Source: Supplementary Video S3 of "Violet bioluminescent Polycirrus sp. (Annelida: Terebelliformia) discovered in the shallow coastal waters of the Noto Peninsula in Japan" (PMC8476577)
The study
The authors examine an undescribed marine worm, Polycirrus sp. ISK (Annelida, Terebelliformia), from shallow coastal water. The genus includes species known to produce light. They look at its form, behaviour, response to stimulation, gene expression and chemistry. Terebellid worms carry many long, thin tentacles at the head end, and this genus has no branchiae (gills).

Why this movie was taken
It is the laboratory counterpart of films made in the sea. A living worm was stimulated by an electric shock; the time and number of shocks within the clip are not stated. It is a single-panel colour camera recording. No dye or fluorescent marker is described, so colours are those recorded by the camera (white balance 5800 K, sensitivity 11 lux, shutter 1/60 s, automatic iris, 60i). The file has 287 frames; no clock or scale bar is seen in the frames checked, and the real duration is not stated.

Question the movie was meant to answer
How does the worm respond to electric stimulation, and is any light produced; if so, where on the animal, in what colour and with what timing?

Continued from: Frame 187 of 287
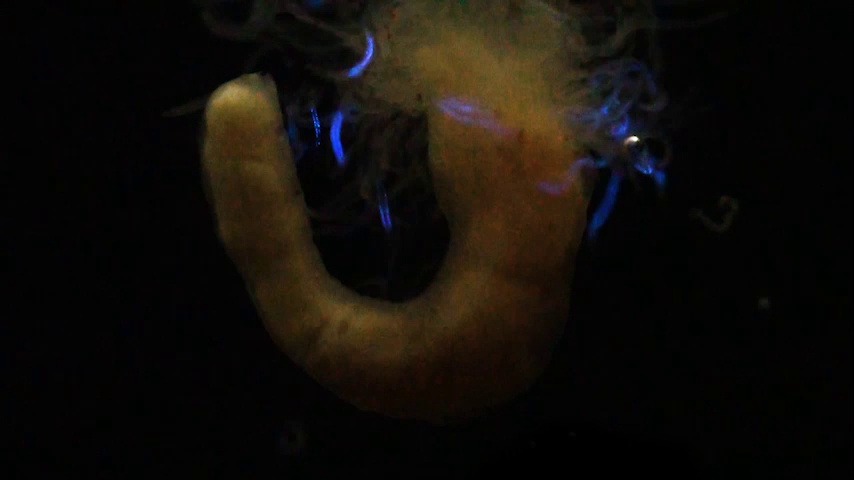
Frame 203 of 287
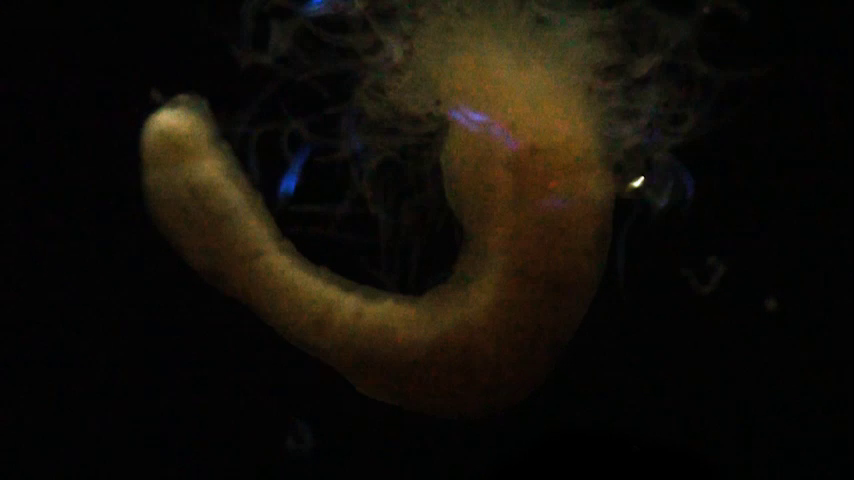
The worm's common drive to its tentacles is lapsing a second time, but less completely and less evenly than before. The two-lined stretch in the bend and the tangle beside the anterior trunk fade first, close together. The curved stretch nearer the crown hooks over, probably by muscle contraction, and darkens later. Dull tentacles stay visible where the tangle shone, so their light has really fallen. Two stretches resist: the upper one over the trunk dips and then recovers, while one beside the tail limb brightens as its neighbours fade. Excitation probably falls below threshold in most tentacles while local activity persists in a few.

The unlit tail limb swings outward, opening the U and leaving a clear gap beside that surviving stretch. It keeps glowing, so continued contact with the tail is not needed; touch could still have helped start it. The dotted strand goes dark early, leaving its gland-like appearance unresolved.

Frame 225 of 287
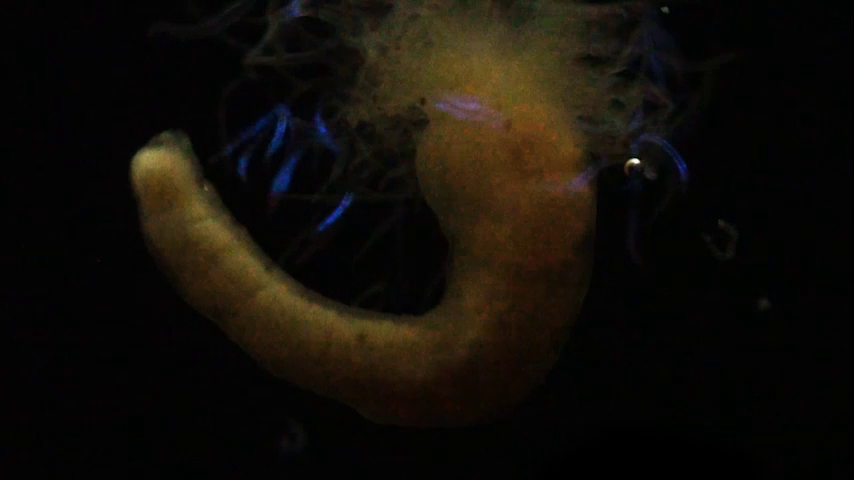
The tentacles enter a third round of light production, so the second lapse was also reversible and usable reserves clearly remain. It starts weakly in several places almost at once: a curved tail-side stretch and a short piece near the crown glow first, with the tangle beside the anterior trunk joining a few frames later as a dim hanging tentacle and a brighter arc, and the lower stretch over the trunk relighting. The tangle peaks early and sinks again. Only then does the tail-side group light strongly: the surviving stretch lengthens toward the crown, and several neighbours switch on within a few frames. The previous recovery began on the tangle side, so the order is not fixed, which favours shifting local thresholds over spread from one starting point. A new shock remains possible.

The tail limb stays clear of these newly lit tentacles, so direct tail contact is not needed, weakening my touch suggestion. At the end of the interval most of the tail-side group dims together, while a piece deeper in the bend stays bright. Paired lines now appear in several stretches, strengthening the case for luminous margins.

The detached coil does not relight. The trunk remains unlit as its inner anterior bulge returns, probably through muscle contraction shifting body fluid.

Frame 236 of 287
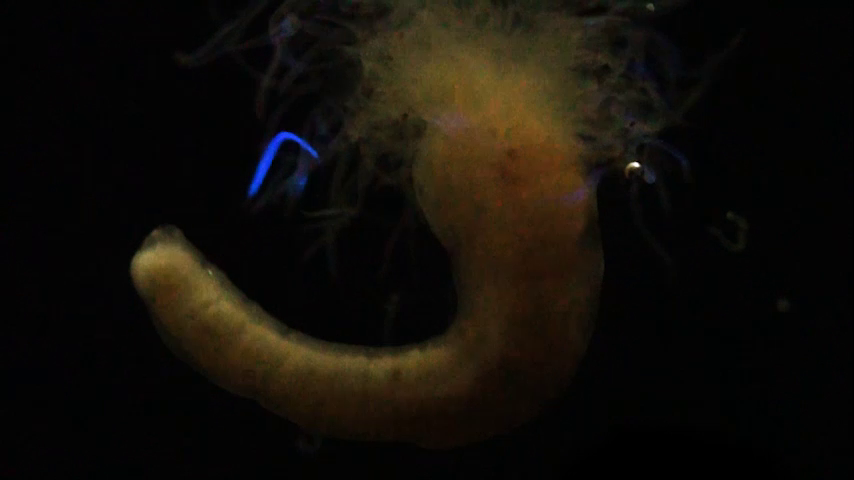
The worm's third round of light is narrowing to one dominant tentacle while excitation lapses elsewhere. On the tail side of the crown, a hooked tentacle brightens abruptly and stays lit, its glow later reaching around the bend of the hook. Beside it a short stretch flashes, goes nearly dark, flashes again and fades within a few frames, so neighbouring light sources, whether separate tentacles or parts of one, can fire on different schedules. The piece deeper in the bend goes dark almost at once, leaving dull tissue behind. The arc in the tangle and the upper stretch over the trunk fade more gradually. The common drive is probably weakening, with local excitation or a lower threshold sustaining the hook.

The hook glows as a continuous band without clear paired lines. Luminous margins may therefore not be general, though saturation or viewing angle could hide them.

The unlit tail limb keeps swinging away, opening the U, so the hook brightens without tail contact.

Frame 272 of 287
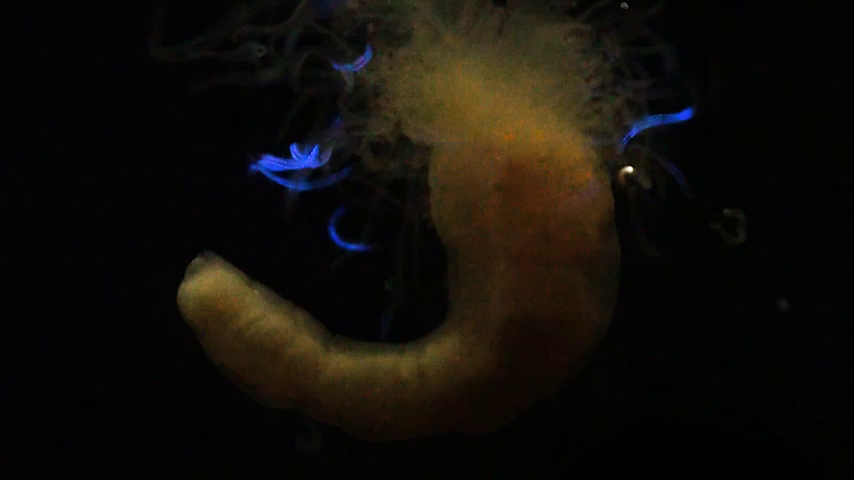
The worm's tentacles surge again without having gone dark first, so this is a renewed spread of the third round around the dominant hook, which stays lit while others join it. The short stretch beside the hook relights first. Several tail-side neighbours and a piece nearer the crown follow, and light on the tail side of the crown climbs to its strongest level so far. The tangle side beside the anterior trunk comes last, where a small spot grows into a long, bright strand. This reverses the order of the second round, which began on the tangle side. Shifting local excitability probably decides which tentacles respond first, with or without another shock.

The lit tentacles keep contracting: the hook folds down onto its neighbour to form a compact bundle, and a straight stretch in the bend curls into a C. Once lit, the C and the piece nearer the crown do not hold steady but dip and recover within a frame or two, mostly on separate schedules, so they are still being driven in pulses. Fine parallel lines appear in the bundle, but overlapping tentacles could produce them as well as luminous margins.

The tail limb shortens and stays clear of these tentacles, so tail contact is not the trigger. The trunk and detached coil remain unlit.

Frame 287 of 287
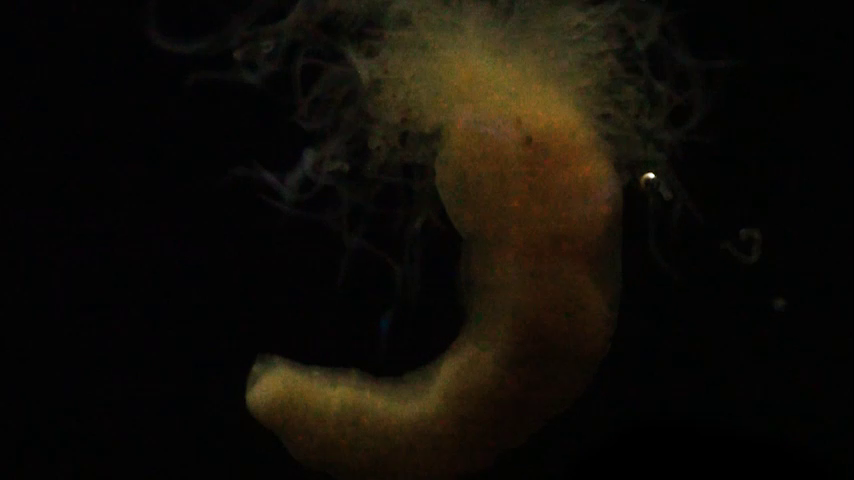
The worm's tentacles shut down together again, ending the third round of light. Local control persists until just before: the C-shaped stretch in the bend goes nearly dark, flashes, goes dark and flashes again within five frames, while the piece nearer the crown dips once and returns to full brightness. The long strand beside the anterior trunk stays bright until it collapses first, and the bundle and the piece nearer the crown follow, so that within about four frames both sides of the crown lose almost all emission. Dull tentacles remain visible where they shone and the trunk's brightness holds, so a common drive, nervous or set by the shock, has probably lapsed. The earlier recoveries make exhaustion less likely, but the movie ends too soon to test this.

No luminous cloud is left behind, favouring light retained in or on the tentacles. A small, faint bluish piece deep in the bend persists and strengthens slightly, possibly weak local emission. Several branching tentacles now lie where the bundle was, so overlap may explain its parallel lines.

The tail limb swings outward and shortens, moving fastest as the light fails; body contraction continues without renewing the glow.

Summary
The worm makes blue light in its tentacles, while its trunk shows no emission of its own. Light is already on at frame 1, mainly in a tangle beside the anterior trunk. It runs down to a low near frame 57, then partly recovers. From about frame 53, individual stretches flash on and off, often for only one to three frames and every three to six frames, on separate schedules. Nearly all go dark together between frames 118 and 122. A second round begins near frame 141 on the tangle side and spreads to tail-side tentacles by frame 159. It lapses incompletely near frames 195–203. A third round starts weakly in several places from about frame 204, dips around frame 236 with one hooked tentacle still lit, surges again by frame 251, and ends abruptly at frames 279–282.

Each recovery shows that usable reserves remained. Probably a common drive, nervous activity or repeated shocks, sets the rounds, while local thresholds decide which stretches respond. The trunk and tentacles also bend and contract, probably by muscle acting against body fluid, but continue moving in the dark, so contraction alone does not trigger light.

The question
The movie answers this partly. It clearly shows blue light confined to tentacles, often to short stretches, with an unlit trunk (frames 1, 54 and 187). No luminous cloud persists in the water, favouring light kept in or on tissue, although thin luminous mucus is not excluded. The light comes as brief local flashes and steadier glows, grouped into rounds separated by one dark interval (about frames 122–140) and a partial lapse (about frames 197–203).

Timing relative to the shock is not answered: the clip lacks a dark baseline, shock marker and clock, so it cannot prove that shocks caused the light or give latency. If the file keeps the camera's roughly 30 frames per second, the shortest flashes last about 0.03–0.1 s. That would agree with flashes of about 0.1 s, repeated for 0.3–1.1 s, reported for this worm under its later name *Polycirrus ikeguchii* and for two relatives (PMC10049758). That paper also found that a colony's light weakened only after about 30 s of continuous stimulation, so exhaustion is an unlikely cause of the shutdowns here. The field films of this study also show short flashes with dark spells between them.

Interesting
1. Neighbouring stretches flash out of step, yet many shut down together. In *P. onibi* and *P. aoandon*, pinched tentacles neither synchronised nor triggered their neighbours (PMC10049758), so the shared shutdowns may reflect the electric stimulus or a nervous drive. I am confident of the pattern, because the separate coil shows no such flicker, but much less of the mechanism; twisting could mimic some pulses. Film with timestamped single shocks, then block neural transmission or cut the tentacle nerve.

2. A separate coil faded smoothly, losing about half its blue light between frames 14 and 54. It was faint by frame 128 and nearly colourless by frame 187, and it did not flash or join later rounds. A shed luminous piece could act as a decoy, but its detachment is likely rather than proven, and decoy use is a guess. Sever tentacles, measure their decay and response to shock, and offer them to predators.

3. Some lit stretches show two parallel lines (frames 159 and 187), possibly luminous margins of a grooved tentacle, while the hook at frame 236 lacks them. This worm has thick, deeply grooved tentacles and thin, cylindrical ones (PMC10049758), so the two appearances may be two tentacle types. Confidence is low to moderate, because adjacent tentacles, folds or saturation could mislead. Image single tentacles of each type at high magnification, then section them to locate light-producing cells.

